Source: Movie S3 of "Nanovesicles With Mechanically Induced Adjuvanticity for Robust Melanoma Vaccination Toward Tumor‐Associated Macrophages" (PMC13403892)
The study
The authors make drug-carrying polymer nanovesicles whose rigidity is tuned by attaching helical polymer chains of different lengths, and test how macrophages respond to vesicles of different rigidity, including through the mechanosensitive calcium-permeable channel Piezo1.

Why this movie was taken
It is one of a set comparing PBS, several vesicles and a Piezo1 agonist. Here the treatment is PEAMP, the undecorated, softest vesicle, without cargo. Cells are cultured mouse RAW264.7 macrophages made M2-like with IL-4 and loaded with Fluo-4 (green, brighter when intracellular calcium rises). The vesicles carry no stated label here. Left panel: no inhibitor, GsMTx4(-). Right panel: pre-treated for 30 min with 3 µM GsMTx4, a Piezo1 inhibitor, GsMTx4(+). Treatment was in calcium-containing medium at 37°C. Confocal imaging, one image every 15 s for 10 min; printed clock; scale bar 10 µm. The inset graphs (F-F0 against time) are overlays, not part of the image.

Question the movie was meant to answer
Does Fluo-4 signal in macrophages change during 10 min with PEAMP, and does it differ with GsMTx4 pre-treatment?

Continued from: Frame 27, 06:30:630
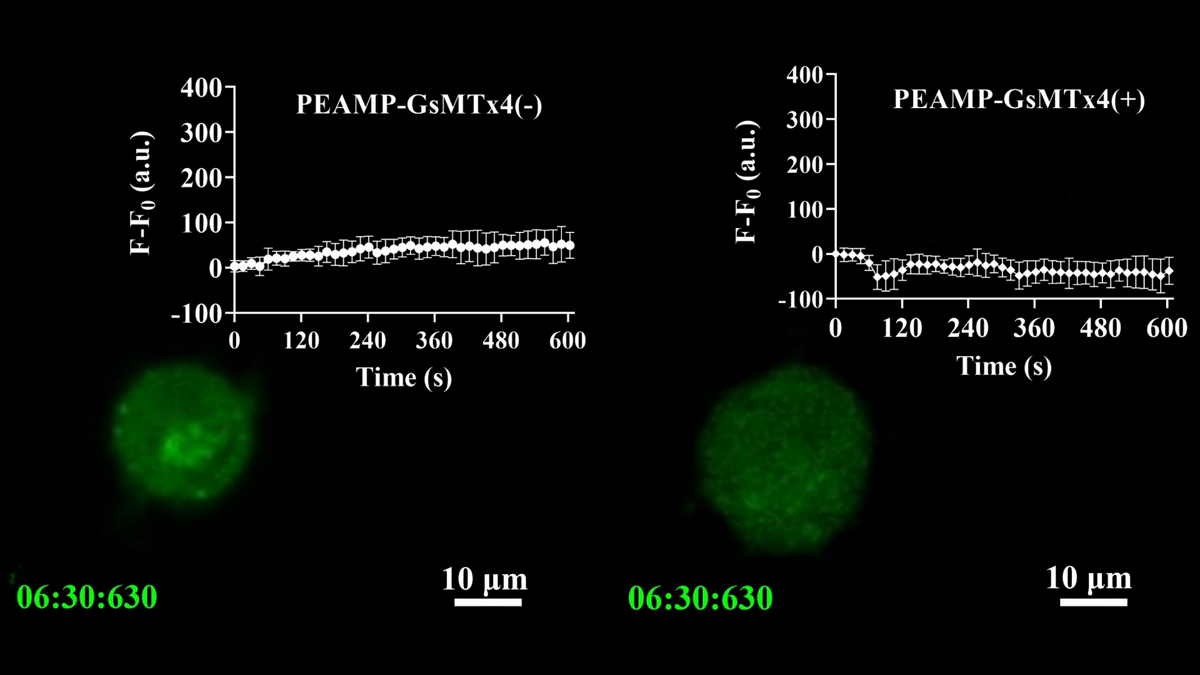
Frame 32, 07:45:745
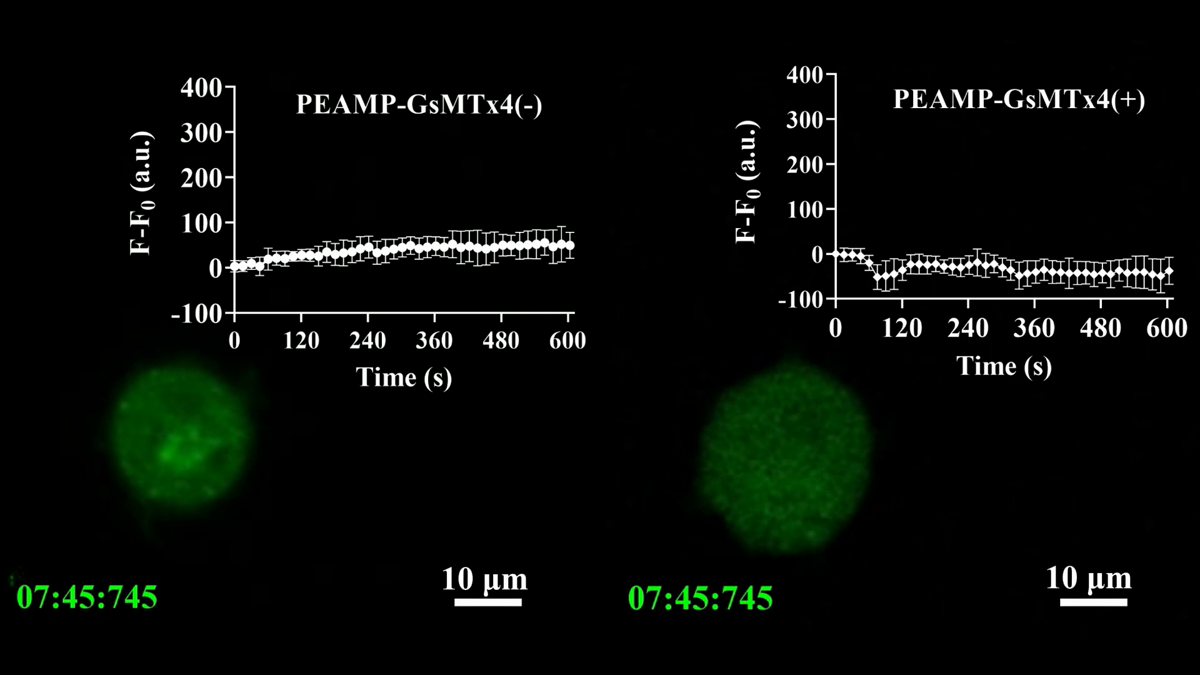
The untreated macrophage keeps bulk calcium steady while its surface activity wanes on one side and continues weakly on the other. The fringe near the former edge-spot site shrinks to a trace over about 45 seconds, whereas the opposite side carries a thin, curved process that is fainter by the last image, probably a filopodium or ruffle edge turning over. One punctum inside the margin persists while several others dim, again suiting a vesicle or membrane fold better than a calcium spark. The slight brightening at 06:30 is gone within 15 seconds, and the compact central cluster rearranges only slightly.

The GsMTx4-treated macrophage stays dim and mottled but is not inert at its surface. Its fine projection stays about 3 µm long for some 45 seconds before shortening, and the blunt tip at another pole remains. GsMTx4 therefore does not abolish protrusion in this cell.

The overlaid averages are nearly flat over this period, slightly raised without inhibitor and lowered with it. This suggests that calcium entry and removal are roughly balanced, and a steady level is not what continuous bleaching alone would give in the treated cell.

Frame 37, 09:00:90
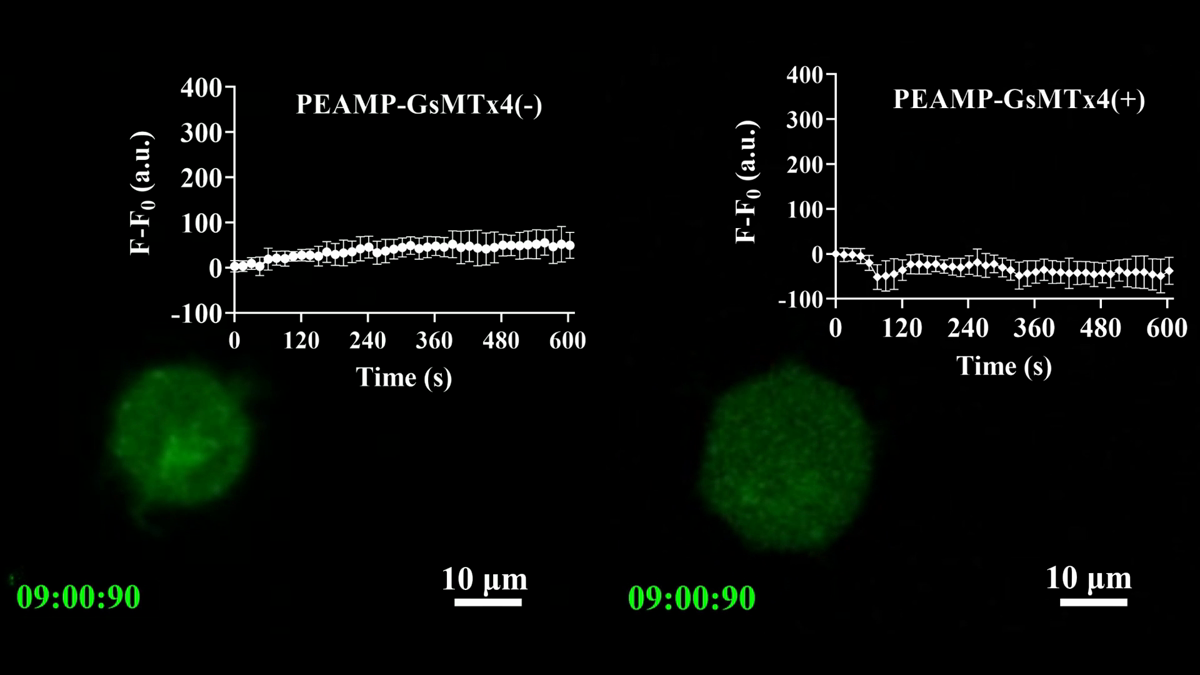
The untreated macrophage steps up its surface activity again without a calcium surge. A faint fringe returns from 08:00 beside the former edge-spot site and thickens, and from 08:30 a short stub on the opposite margin lengthens into a thin, hooked process. Renewed actin assembly probably drives both. Cytosolic Fluo-4 is about 9% higher at 08:00–08:15 and then partly falls back, so this slight rise precedes the hook rather than accompanying its growth; it is no larger than earlier fluctuations. The central cluster becomes a wedge with a streak reaching toward the base of the new process. Organelles or cytoplasm may be drawn toward the active edge, but a fold crossing the focal plane would look similar. The puncta under the margin become less distinct.

The GsMTx4-treated macrophage brightens by about 5% up to 08:30 and then dims by about 11% within 30 seconds, to the lowest level yet. Its blunt tip persists while the fine projection draws in, leaving an angular outline. A fall in resting calcium could do this, but so could slow focus drift, and the reversals argue against bleaching alone. Nine minutes of soft PEAMP have still produced no surge in either cell.

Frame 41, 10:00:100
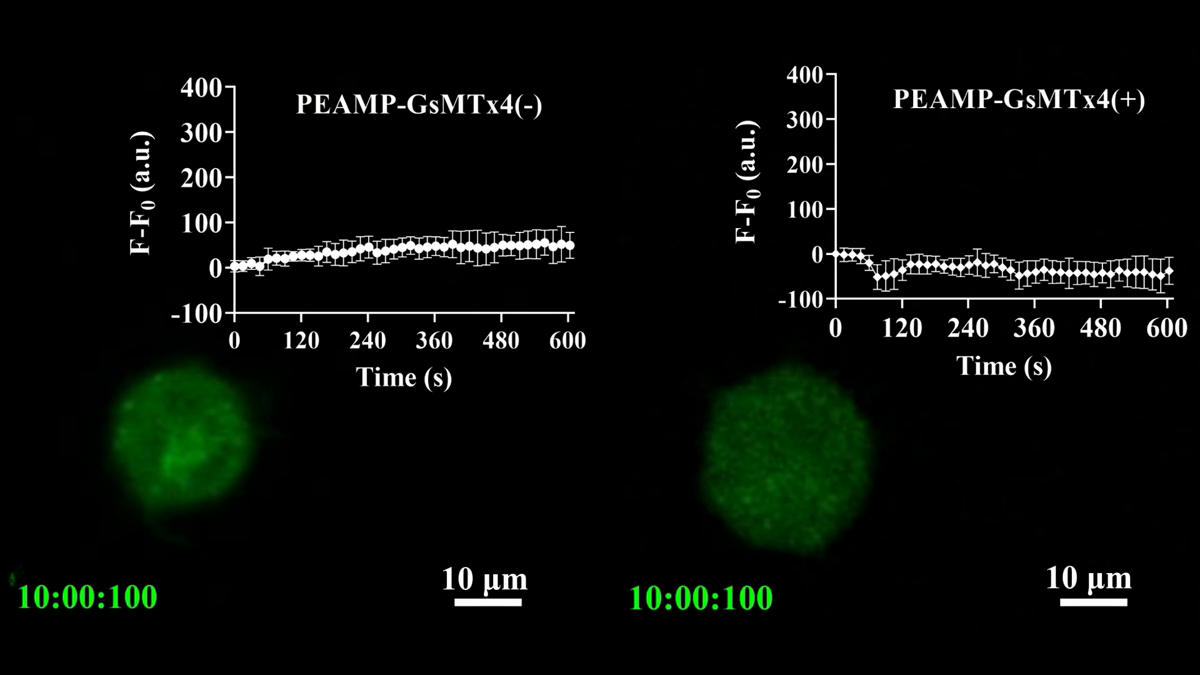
The untreated macrophage ends the ten minutes still remodelling its edge, with bulk calcium controlled. The hooked process broadens at its base over 15 to 30 seconds as dye-containing cytoplasm fills it, then its base merges into a slight bulge of the cell body while its outer part thins to a faint curved strand that reaches about as far out as before. A second, pointed projection appears on the neighbouring margin at 09:15–09:30 and then withdraws. Actin probably drives these changes. The central cluster reaches toward the hook early on, then draws back into a wedge, suggesting that organelles or cytoplasm shift with the protrusion. Puncta sharpen again beneath the margin, so focus may explain their earlier fading.

The GsMTx4-treated macrophage stays dim, mottled and angular, ending about 15–20% below its start. Neither cell surged. The overlaid averages finish near +50 without inhibitor and −40 with it, but in the paper's PBS movie they finish near +20 and −57. The fall with GsMTx4 thus occurs without any vesicle, and more likely reflects lost resting influx, an effect of the toxin or gradual signal loss than a response to PEAMP. Only the slight extra rise without inhibitor could be vesicle-evoked.

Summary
Macrophages keep cytosolic calcium low by pumping it out of the cell and into stores. If a vesicle stretched the plasma membrane enough to open Piezo1 strongly, calcium would run in and Fluo-4 would brighten throughout the cell. The paper's Yoda1 movie shows this: the uninhibited cell doubles its signal between about 01:00 and 01:30. Over ten minutes with soft PEAMP, neither macrophage did so.

The untreated cell settled about 6% above its start, most of it gained in the first minute. On top of this it brightened by up to another 10% for short spells, most clearly at 03:45–04:00, and fell back each time. Its surface projections appeared within the first minute, waned near 05:30, resumed by 06:30 and grew into a hooked process around 09:00, probably through actin turnover. Its bright central cluster rearranged repeatedly, compact at 03:15 and fanned into streaks at 04:45.

The GsMTx4-treated cell dimmed slightly by 02:00 as its outline enlarged, brightened back at 04:15, dropped by 12% at 05:30, half recovered, and ended 15–20% below its start. It became angular by about 03:15 and extended a projection of about 3 µm near 06:30.

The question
The movie answers the first part well: there is no large Fluo-4 rise in either cell at any sampled time; comparing 00:00 with 03:45, 06:30 and 10:00 shows this best. Transients between the 15 s images could be missed.

Without inhibitor the overlaid average ends near +50, against about +20 in the paper's PBS movie, with overlapping error bars. A weak calcium entry with PEAMP is plausible but not established.

The averages do differ with GsMTx4, ending near −40. However, PBS with GsMTx4 falls as far, to about −57, so most of the difference is not specific to PEAMP. The inhibitor gap is about 90 units here and about 75 in PBS. Lost resting influx, an effect of the toxin, dye loss or bleaching could cause the fall. One cell per panel, a non-ratiometric dye, possible focus drift and GsMTx4's effect on other channels prevent assigning the rest to Piezo1.

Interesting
The untreated macrophage repeatedly extended and withdrew projections without a calcium surge. Macrophages ruffle constitutively, and in human macrophages chelating cytosolic calcium did not stop the fluid uptake that ruffles serve (PMC4823870). The treated cell projected less, but so did the uninhibited PBS cell, so GsMTx4 need not be the reason; PEAMP or cell-to-cell variation could equally explain it. I am confident of the turnover but not of its cause. An actin reporter in many cells, with and without PEAMP, GsMTx4 or Piezo1 knockout, would test it.

The untreated cell's small, cell-wide brightenings last 15–30 s. They could be weak calcium oscillations, or changes in focus or illumination, since a PBS cell jumps by a similar amount between single images. I favour neither. A ratiometric dye imaged every second would decide.

The central bright cluster compacts and fans out, and reaches toward the hooked process late in the movie. Organelles may be moving with the protrusion; I have moderate confidence in the rearrangement, low in its cause. Organelle markers, z-stacks and microtubule disruption would help.

Edge puncta in the untreated cell persist or recur at similar sites, and similar ones occur with PBS. They could be dye-rich vesicles, membrane folds or repeated local calcium releases; I favour the first two, with low to moderate confidence. Labelled PEAMP, a membrane dye and faster imaging with a calcium-insensitive reference could separate them.

